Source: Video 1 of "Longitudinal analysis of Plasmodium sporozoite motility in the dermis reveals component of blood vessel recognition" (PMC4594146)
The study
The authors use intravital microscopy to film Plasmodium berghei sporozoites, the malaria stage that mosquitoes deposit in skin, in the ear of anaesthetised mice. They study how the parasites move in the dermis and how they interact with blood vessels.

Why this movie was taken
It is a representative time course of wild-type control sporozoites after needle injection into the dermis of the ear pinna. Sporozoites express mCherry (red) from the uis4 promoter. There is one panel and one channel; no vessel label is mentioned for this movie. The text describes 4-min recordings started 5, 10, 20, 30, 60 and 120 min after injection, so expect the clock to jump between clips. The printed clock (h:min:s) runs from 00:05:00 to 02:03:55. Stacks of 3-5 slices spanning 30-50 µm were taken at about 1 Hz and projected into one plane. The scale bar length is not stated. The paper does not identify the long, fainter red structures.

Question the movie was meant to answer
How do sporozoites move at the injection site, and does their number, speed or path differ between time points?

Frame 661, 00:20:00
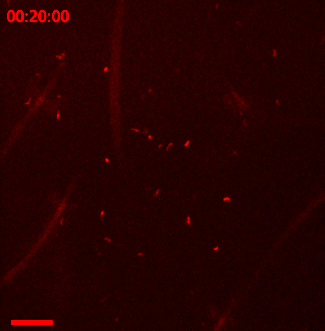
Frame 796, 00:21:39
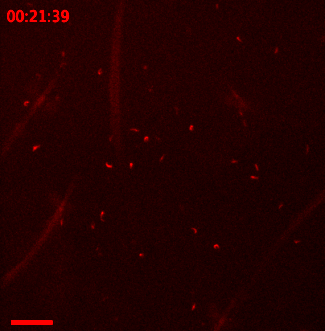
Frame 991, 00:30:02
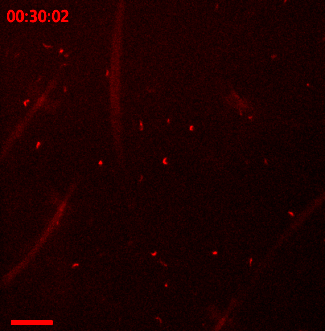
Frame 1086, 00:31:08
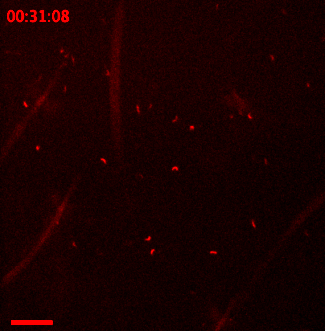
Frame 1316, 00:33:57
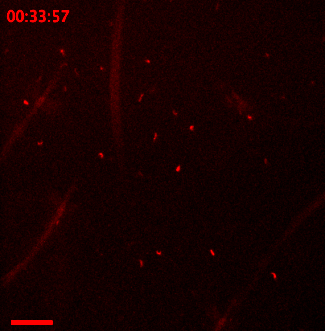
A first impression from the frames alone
The same few parasites may be progressively confined, rather than movers leaving and non-movers remaining. Across the contact sheets each site holds a parasite, within about one to two body lengths, in every recording from about 20 min to two hours. Early on these cells loop, shuttle or change outline. By 40-60 min most keep one place and outline. If each site holds one individual, motile cells are themselves being slowed or captured, so the population decline is not only selective departure. Identity across the gaps is inferred. Contact with a vessel, matrix trapping or declining adhesion turnover could each cause it.

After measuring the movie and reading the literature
Roaming malaria parasites settle and stop in skin
Five malaria parasites in mouse skin appear to be the same cells filmed repeatedly from 20 minutes to two hours, all moving at first and four of them later still, so part of the slow-down seems to happen in parasites that stay, as the source paper's own counts already suggested.

What fails comes first. If confinement tightened steadily in each cell, linked cells should shrink their orbits from clip to clip. They do not do so significantly at any gap: from 20 to 30 min four fell and six rose, and the best case, 30 to 40 min, gives nine against five (p=0.09). Most parasites at two hours have no traceable past: 10 of 19 link to nothing at 60 min. The cause cannot be tested, as Video 1 has no vessel label, viability marker or depth.

What holds is narrower. The field is steady to about a pixel. Five cells chain by position from 20 to 120 min, where shifted positions give almost none. All five moved at 20 min; four are still at 60 and 120 min. Between the left hairs, a parasite loops widely at 20 min, shuttles at 30, and is fixed from 40 min. Beside the upper central hair the same happens. In the lower field one circles until 40 min and is still by 60; its neighbour, absent at 20 min, makes its last turn on film at about 41 min. From 20 min on, 8 of 48 linked pairs go from moving to still and one the other way, and that one is a track I reject. Movers are also lost more often than still cells (27 of 57 against 5 of 21), partly because they outrun the linking distance. In-place stopping and departure therefore probably act together.

Two features qualify the reader's picture. The parasite left of the central hair's lower end never stops: it rocks on one axis at 40, 60 and 120 min. And three of the five named-site cells pause and move again, although two of those pauses look like cells seen end-on. Stops and restarts also occur in both other movies opened, at 10 min; neither can test persistence. Identity across gaps rests on position, since outline alone separates the cells poorly.

The main conclusion is in the source. It says the rise in circling is not due to others leaving, because absolute numbers rise, and that many parasites later stop for unknown reasons; it plots those counts. Later work repeats the time course in three species and shows individuals alternating between high and low motility in skin; stop and go phases were measured earlier in obstacle arrays. What is left is an illustration in five inferred individuals from one movie.

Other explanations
1. Departure of movers alone. For: from 20 min on, 27 of 57 moving tracks are unlinked at the next clip against 5 of 21 still ones, though a mover can outrun the 12 µm limit, so the comparison is biased. The paper's totals fall from 100 to about 62. Against: 8 moving-to-still links and S4a's filmed arrest. About 10% as the only cause; very likely a co-contributor.
2. Refilling by different parasites. For: gaps of 6 to 56 min unseen, neighbours within a body length of S4a at 30 min, weak outline identity. Against: chain excess over null. About 10-15% for any one site over 20-40 min, 5-10% over 40-120 min. The shift null does not model clustering of parasites at favoured spots, so it may be too generous to identity.
3. Registration, focus or tracking artefact. Hairs move about 1 px; stops are visible in raw crops. About 3%.
4. Hidden motion in depth. Could explain the round-dot pauses of S1 and S2, hence some of the reversibility; unlikely for a crescent fixed for 4 min in three clips. About 15% for the pauses, 5% for the final stillness.
5. Light damage or exhaustion in a repeatedly imaged field. Not excluded, no control. About 15% as main cause of stopping.

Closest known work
Nearest: PMC4594146 (source, opened). Same population conclusion from absolute counts; it does not link individuals between clips in what I read. What is left as new: five position-linked cells in one movie, with pauses, and one cell that keeps rocking.
PMC8033530 (passages opened): same time course in three species, motile and non-motile counts relative to 5 min; population level.
PMC10205706 (passages opened): individuals tracked for about 7-9 min on average in films of up to 40 min, alternating high and low motility, also away from vessels. Same reversible switching; not followed to 2 h.
PMC3116815 (passages opened): stop and go phases of single sporozoites in obstacle arrays; says parasites vary their pattern over time. Same pauses, different setting.
PMC4594263 (opened, commentary) and PMC12606807 (passages opened, review): nothing closer.

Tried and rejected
A check failed and was redone. Population Rg over all detections was dropped because hair-associated spots contaminate it. Vessel contact is untestable: red fibres resemble the unlabelled fibres beside CD31 vessels in Video 2. The chain at (65,89)/(66,52) was rejected for jumps between neighbours. The paired Rg test and the outline identity test did not support the strong reading and are reported as such. Stop/resume counts in movies 8 (10 and 12 of 28 tracks) and 2 (5 and 9 of 21) use a body-length calibration and can include neighbour swaps, so only existence is claimed. Still cells are not always permanent: 5 of 21 are unlinked at the next clip, and of three still cells at 10 min the two that link are moving at 20.

